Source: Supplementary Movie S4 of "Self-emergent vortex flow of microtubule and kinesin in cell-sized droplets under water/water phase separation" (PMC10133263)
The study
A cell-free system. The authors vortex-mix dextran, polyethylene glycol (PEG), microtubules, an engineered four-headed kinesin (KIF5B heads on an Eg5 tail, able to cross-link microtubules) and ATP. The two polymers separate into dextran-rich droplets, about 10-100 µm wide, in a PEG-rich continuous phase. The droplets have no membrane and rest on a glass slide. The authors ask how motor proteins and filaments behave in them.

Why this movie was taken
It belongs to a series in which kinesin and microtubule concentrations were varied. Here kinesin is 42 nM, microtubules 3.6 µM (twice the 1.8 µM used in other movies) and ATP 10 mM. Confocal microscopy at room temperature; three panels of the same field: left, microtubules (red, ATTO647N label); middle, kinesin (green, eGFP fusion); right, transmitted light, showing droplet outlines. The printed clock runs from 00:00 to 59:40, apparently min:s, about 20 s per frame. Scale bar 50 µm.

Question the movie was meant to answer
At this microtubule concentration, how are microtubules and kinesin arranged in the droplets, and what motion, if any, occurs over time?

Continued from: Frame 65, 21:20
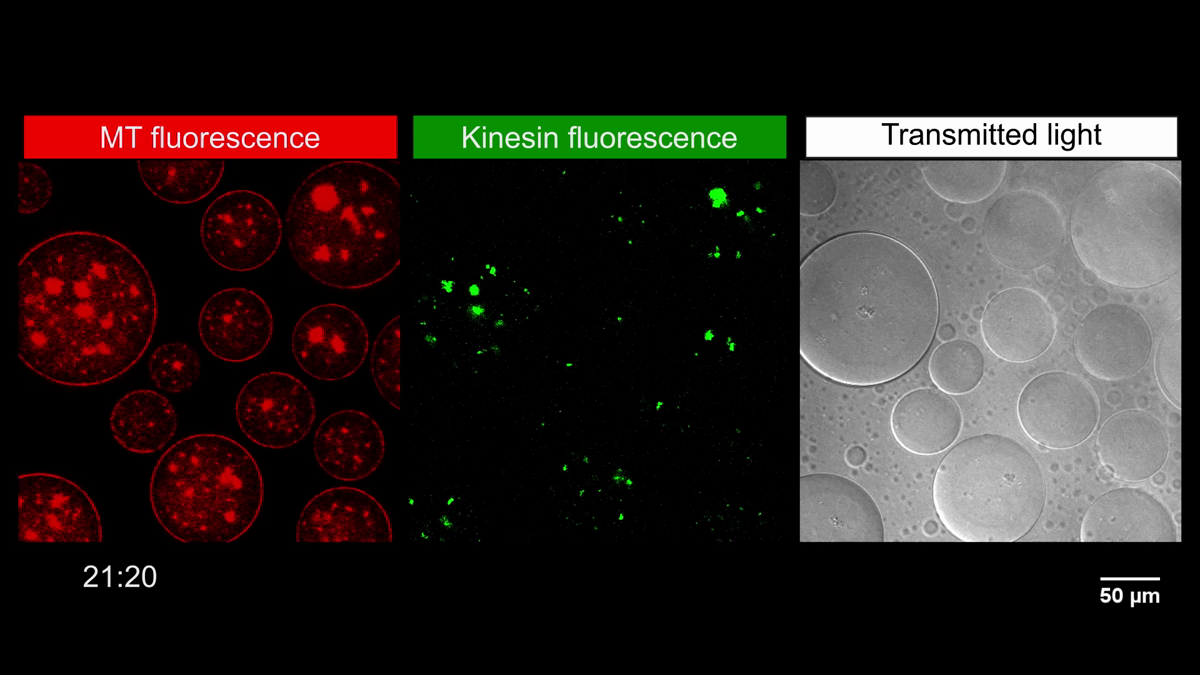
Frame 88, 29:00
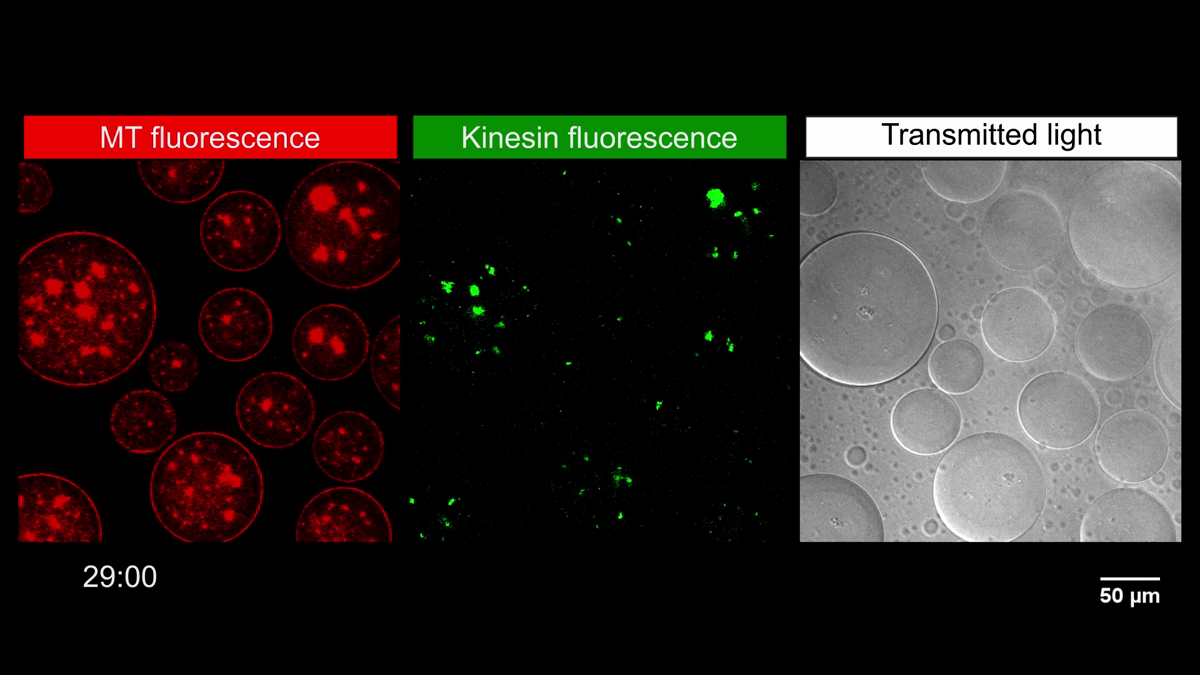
The large structures stay arrested through nearly eight more minutes: no large droplets fuse, their microtubule rims stay intact, and each large clump keeps its kinesin patch. Coalescence has not stopped, though. At 25:00 the lower-right droplet takes in a neighbour only about 14 µm wide, seen by transmitted light but nearly free of microtubules, without visibly rearranging its own clumps. In the left-edge droplet, the two central kinesin-rich clumps still hold their spacing of about 18 µm. With little capillary flow to carry them, the aggregates are probably too large to diffuse far through the viscous dextran, and some may be settled near the glass.

The middle-right pair is a good test of active contraction. Its turning has almost stopped, and its dense cores remain about 19 µm apart, with a gap of about 5 µm that holds only faint filament signal. Such sparse bridges apparently carry too little tension to pull the clumps together, perhaps because too few motors are stepping productively. The upper-right droplet's largest clump moves about 2 µm, but the other clumps and the droplet itself drift with it, so this is not contraction. Persistent kinesin signal reports where motors are, not whether they still hydrolyse ATP.

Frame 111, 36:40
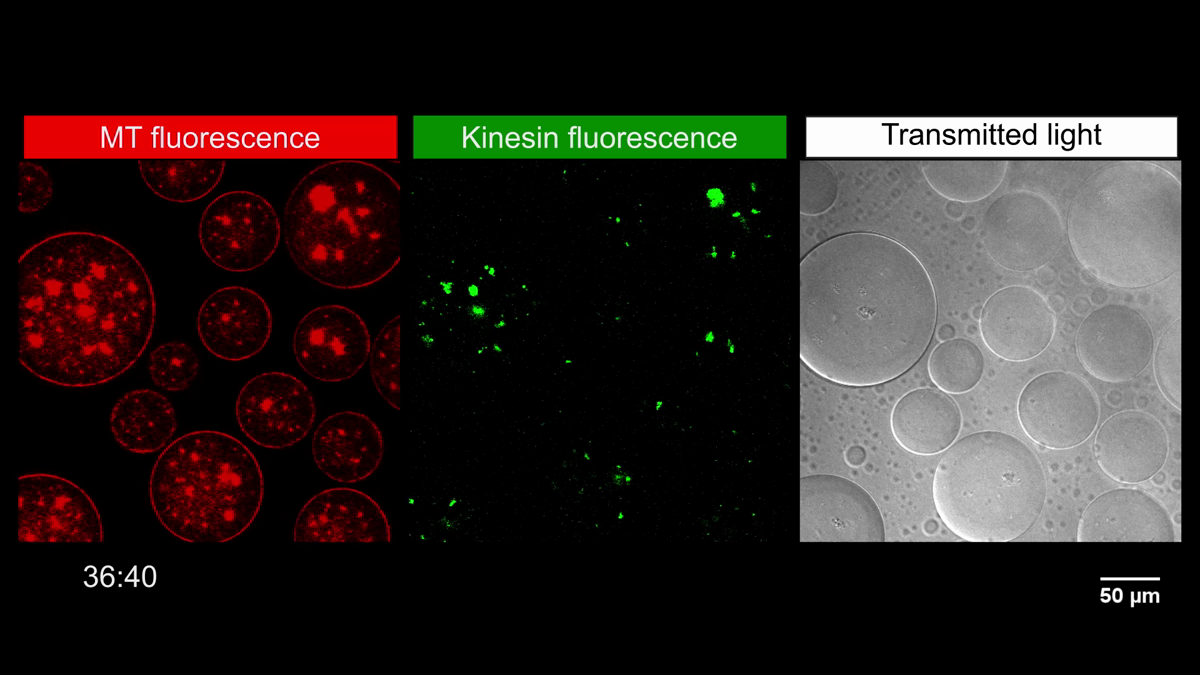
The system remains arrested for more than seven and a half minutes: no fusion is visible, and every large microtubule clump keeps its place and its kinesin patch. The middle-right pair still sits as two separate masses about 5 µm apart at their edges, the left-edge pair keeps its spacing, and the upper-right clump shows no further creep. Fine filaments still speckle the droplets and line their rims, but the dispersed signal keeps slowly falling while the rims stay bright, so filaments may still be leaving the interior for the interface.

Some droplets lie only a few micrometres apart without merging, probably because those settled on the glass rarely drift into contact. A denser coat at the interface could also hinder them.

Fuel loss is possible by now. If the 42 nM counts four-headed molecules and every head hydrolysed about 50 ATP per second, a typical maximum for kinesin-1, 10 mM would last roughly 20 minutes; jammed or unbound motors would use far less. However, in this study's companion movie with the same kinesin and ATP but half the microtubules, clumps keep travelling for its full 30 minutes, whereas clumps here had slowed by about 20 minutes. Depletion is therefore unlikely to be the main cause. Sparse motors held in crosslinked aggregates remain more likely.

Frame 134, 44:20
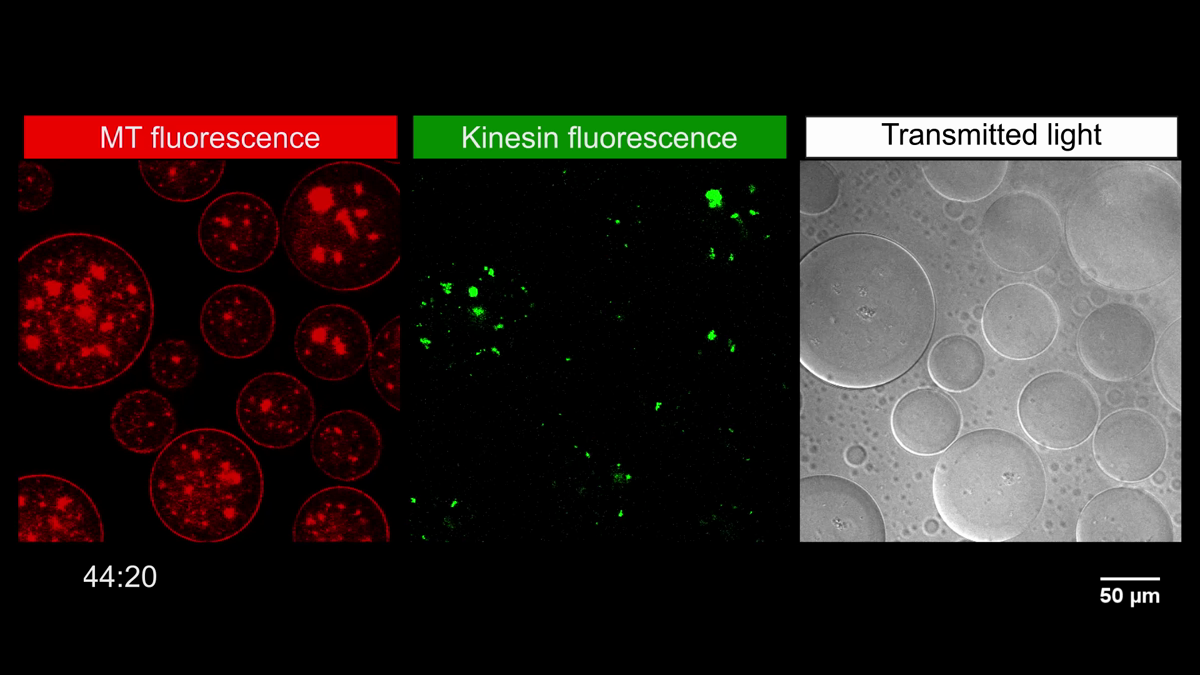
The large aggregates stay arrested for another seven and a half minutes: the big microtubule clumps keep their positions and their kinesin patches, and no large droplets fuse. One small coalescence is visible. At 38:00 the droplet right of the large left-edge one, near the centre of the field, takes in a filament-poor neighbour about 15 µm wide, seen by transmitted light; the host jumps about 2-3 µm toward it and its clumps keep their arrangement. The dextran therefore still flows while the aggregates do not rearrange. The middle-right pair remains two separate masses, and the left-edge pair keeps its spacing. Motors stay bound or trapped in the aggregates without producing visible contraction.

The finest microtubule specks change pattern, but over minutes rather than from one frame to the next, while larger clumps hold still. Small bundles are probably creeping through fluid dextran, which would argue against the whole interior having gelled, though specks crossing the focal plane would look similar. Kinesin patches low in the left-edge droplet brighten as those higher up dim slightly; a small focus shift explains this more simply than motors being recruited. Microtubule rims persist, so interfacial filaments remain in place even without net transport.

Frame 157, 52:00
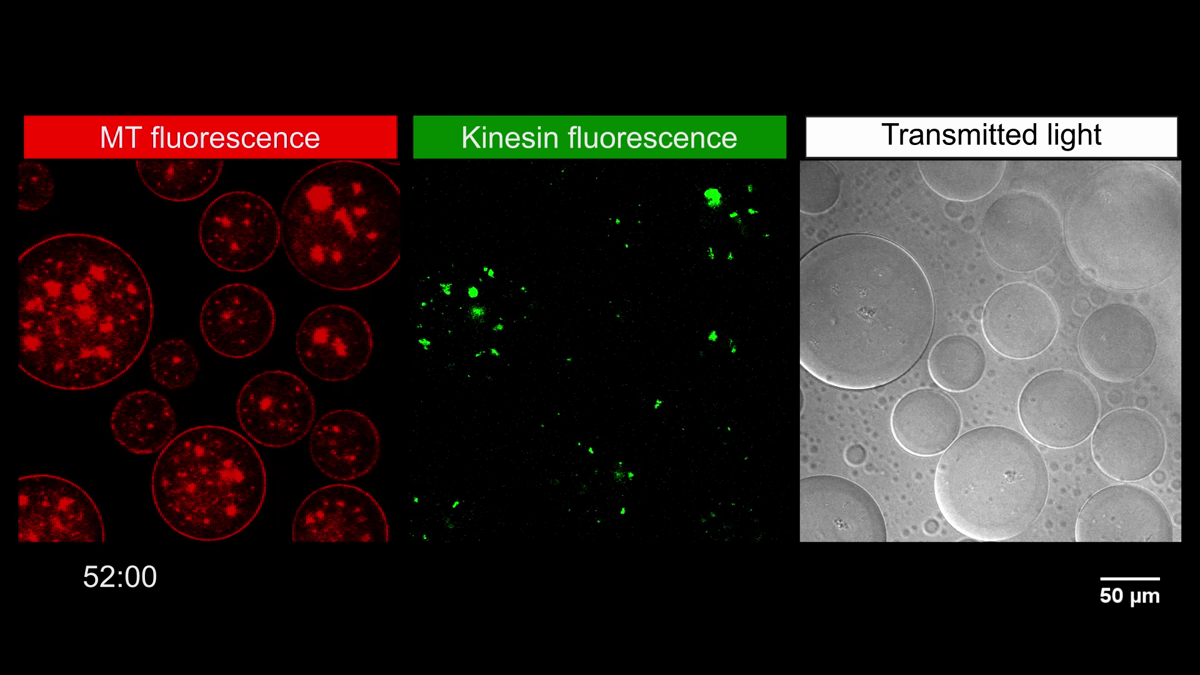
Coalescence of a large droplet has probably occurred just out of view. The right-edge droplet keeps its place until 49:00, withdraws about 20 µm by 49:20 leaving a thin sliver, then disappears from the field by 50:00. This abrupt retreat within 20 s resembles the lower-left corner fusion, where surface tension pulled merging droplets together. The partner is not visible, so bulk displacement remains possible. If it was fusion, the dextran and its microtubule rim stayed fluid enough to merge and reshape after 49 minutes; the arrest would then lie mainly in the aggregates and in droplets lacking a fusing partner.

The departing droplet had appeared to touch the middle-right one without merging, so near-contact alone is not enough, probably because a PEG film still separated them. The middle-right droplet moves only about 1 µm and its two clumps stay about 19 µm apart. Elsewhere, droplets and clumps shift together by at most a few micrometres, and large clumps keep their kinesin patches and spacing, so motor-driven contraction remains undetected.

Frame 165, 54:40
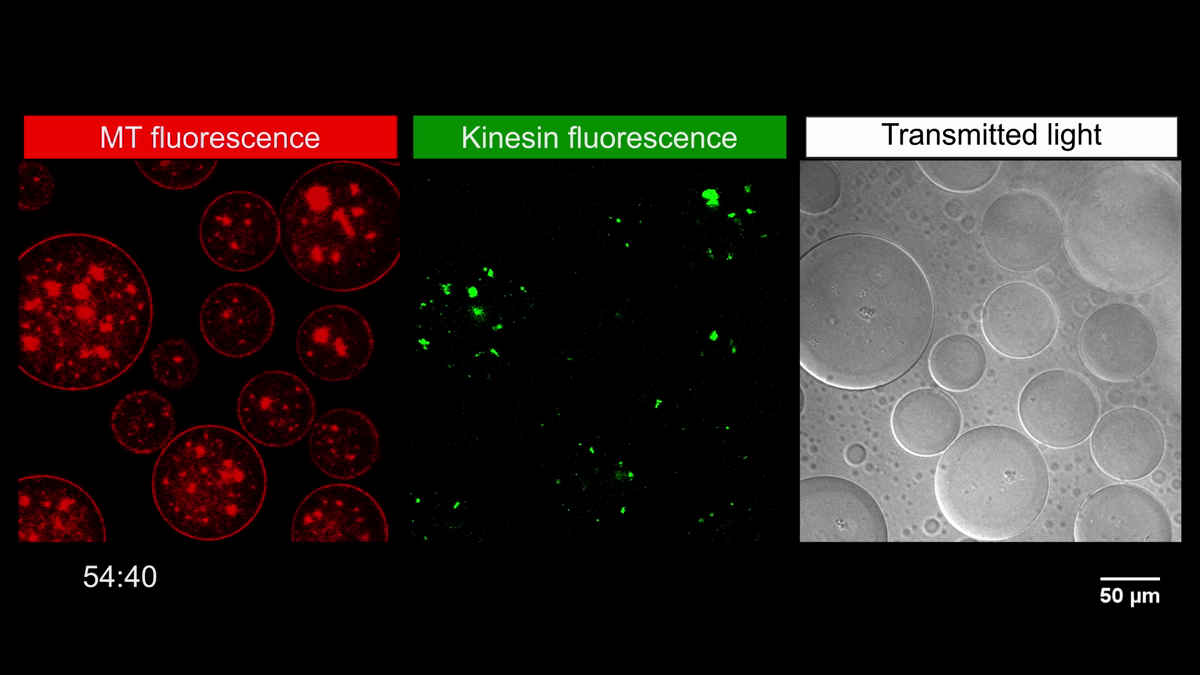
Coalescence probably acts once more beyond the field. The droplet cut off by the top edge keeps its place until 52:40, withdraws upward by about 8 µm by 53:00 and 2 µm more by 53:20, then stays put. A brief pull followed by rest is what fusion with an unseen partner would produce. The curvature of the visible microtubule rim barely changes, though, so any partner was probably small, and the droplet may simply have been displaced. This adds only weak support to the idea that the dextran remains fluid.

The other droplets are not visibly dragged along, and their microtubule aggregates stay arrested: the middle-right pair remains two separate masses about 19 µm apart, the left-edge pair keeps its spacing, and the large clumps keep their kinesin patches. The upper-right droplet almost touches the smaller one beside it, yet both rims stay intact, probably because a PEG film still separates them. Motor-driven contraction remains undetected.

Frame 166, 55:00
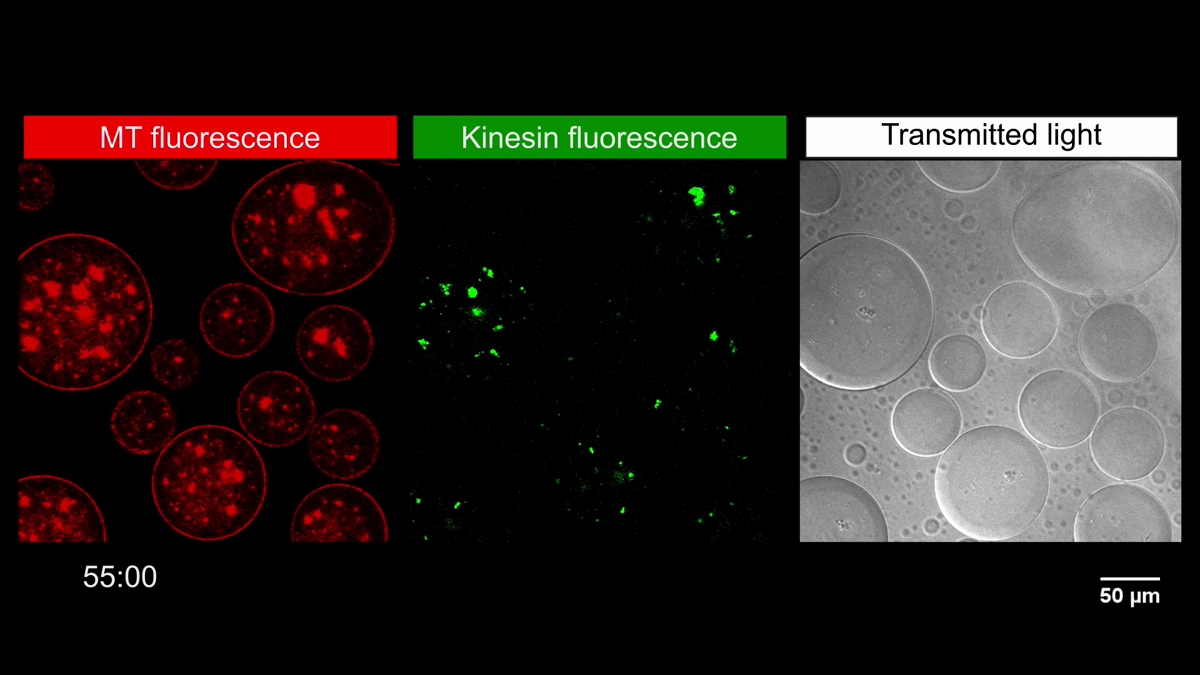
The dextran droplets can still fuse after nearly 55 minutes, and this time coalescence happens in full view. The upper-right droplet has merged with the smaller neighbour it nearly touched, so the PEG film between them has finally given way. One unbroken microtubule rim surrounds both, with none left across the old contact. The new droplet is still oval, about 136 by 112 µm and longest along the fusion axis, so surface tension is probably still rounding it up, as at 01:00. The interfacial filaments have therefore not set into a shell strong enough to block merging.

Cargo moves inward from both sides: the smaller partner's microtubule clumps travel about 20-25 µm and the larger one's about 8-14 µm, each group largely keeping its order. The brightest kinesin patch shifts about 12 µm with its clump. Clumps in unfused droplets barely move. Motion thus still comes from capillary flow, while the aggregates stay cohesive and separate, with no visible motor-driven contraction.

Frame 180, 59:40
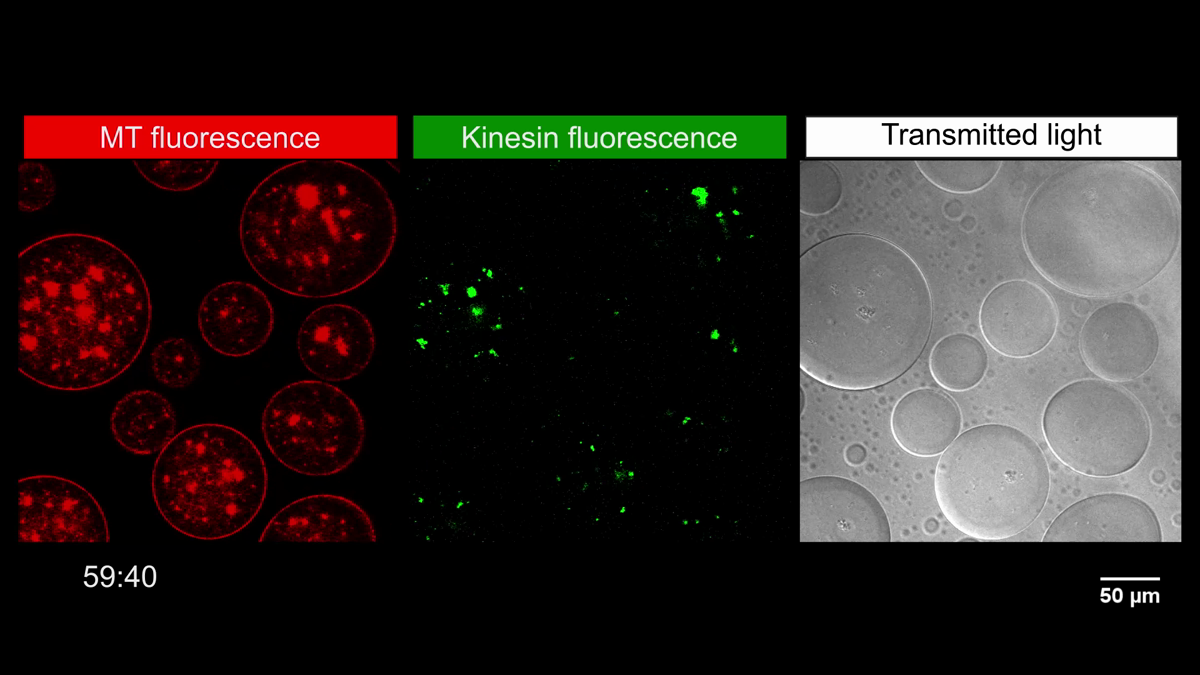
Coalescence stays the main source of motion to the end. Between 58:20 and 58:40, the two touching droplets below the middle-right one, about 67 and 61 µm wide, become one of about 91 by 79 µm with a continuous microtubule rim. The left parent's large clump moves about 28 µm toward its partner, and its kinesin patch makes nearly the same shift. Between 55:20 and 55:40, the droplet cut off by the bottom edge abruptly broadens and its clumps shift, probably through fusion with an unseen partner.

The upper-right droplet shortens by about 5 µm along its long axis, mostly by 56:20, then stays slightly oval. The newest droplet also remains oval, about 89 by 80 µm, at the end. Contact with the glass or the interfacial filaments may slow final rounding.

Unfused droplets hold their clumps, and the middle-right pair remains two masses with a gap of about 6 µm. Over the hour, kinesin stays concentrated in microtubule aggregates, while capillary flow drives the large movements. Early local contraction and joining of clumps, and the slow creep and turning that died away by about 20 minutes, are the only hints of motor work.

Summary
Dextran droplets hold the microtubules as dense clumps, dispersed fine filaments and a thin layer along the dextran-PEG interface. Kinesin sits on the clumps from the first frame, as crosslinking motors would, but shows no matching rim. Surface tension probably supplies most of the motion. Neighbouring droplets fuse repeatedly between 00:40 and 03:00, then less often until about 12:40. Each clear fusion leaves one continuous microtubule rim, and the flow carries clumps, often with their kinesin, by 5-38 µm. In unfused droplets, neighbouring clumps contract and join during the first eight minutes, and clump patterns creep and turn slowly until about 21:00, then nearly stop. The middle-right pair draws from about 23 to 20 µm apart by 08:20, turns by about 30° over the hour, and never closes its roughly 5 µm gap. From 13:40 to 49:00 only small, filament-poor droplets are seen to fuse (25:00 and 38:00). Two large droplets then retreat abruptly at the field edges, probably by unseen fusion, and clear fusions follow at 55:00 and 58:40, so the dextran still flows after nearly an hour.

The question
The movie answers the arrangement clearly. At 3.6 µM microtubules and 42 nM kinesin, each droplet contains scattered, separate filament clumps or mainly dispersed filaments, plus a microtubule rim; kinesin lies on essentially all large clumps, unevenly, and on about half of the small ones (00:00, 13:40, 44:20, 59:40). The authors call these static aster-like structures; radial filament order is not resolved here. Large displacements follow droplet fusion (00:40 to 02:40; 55:00; 58:40), while clumps otherwise settle to a nearly static pattern. The companion movie with the same kinesin and ATP but 1.8 µM microtubules is the useful contrast: its clumps travel a median of about 5-12 µm per 400 s and many reach the droplet edge, against 1-2 µm here. Those motors can therefore drive sustained transport, and the doubled filament load probably holds it back. Early contraction here could be motor-driven, but without samples lacking motors or ATP, and with 20 s sampling in one plane, passive depletion cannot be excluded.

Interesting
First, filaments seem to drain from the interior to the interface. Dispersed microtubule signal falls by about 40-50% over 52 minutes in three unfused droplets, while their rims hold or brighten, which bleaching alone would not do. I am fairly sure of the pattern, less sure that focus plays no part. In dextran droplets coated with liposomes, merging raises surface coverage until coalescence stops (PMC7960712); a filament coat might similarly slow fusion and rounding here. Vary microtubule concentration and length, omit motors, and measure rounding times.

Second, kinesin loading per area varies about tenfold among large clumps. Sparse motors may have been trapped during mixing and exchange slowly. The pattern is clear, its cause is not. Photobleach single patches, or add differently labelled kinesin later.

Third, near neighbours join early, but larger clumps later stay apart with only faint filaments between them. With kinesin-4, small asters merge for about 30 minutes and more filaments give global contraction (PMC9835929), so arrest at higher filament load is not general. Too few motors per filament, or jammed ones, could explain it, with moderate confidence. ATP loss is an unlikely main cause, since the companion droplets stay active for 30 minutes. Compare motor-free, AMP-PNP and higher-kinesin samples in fast three-dimensional imaging.

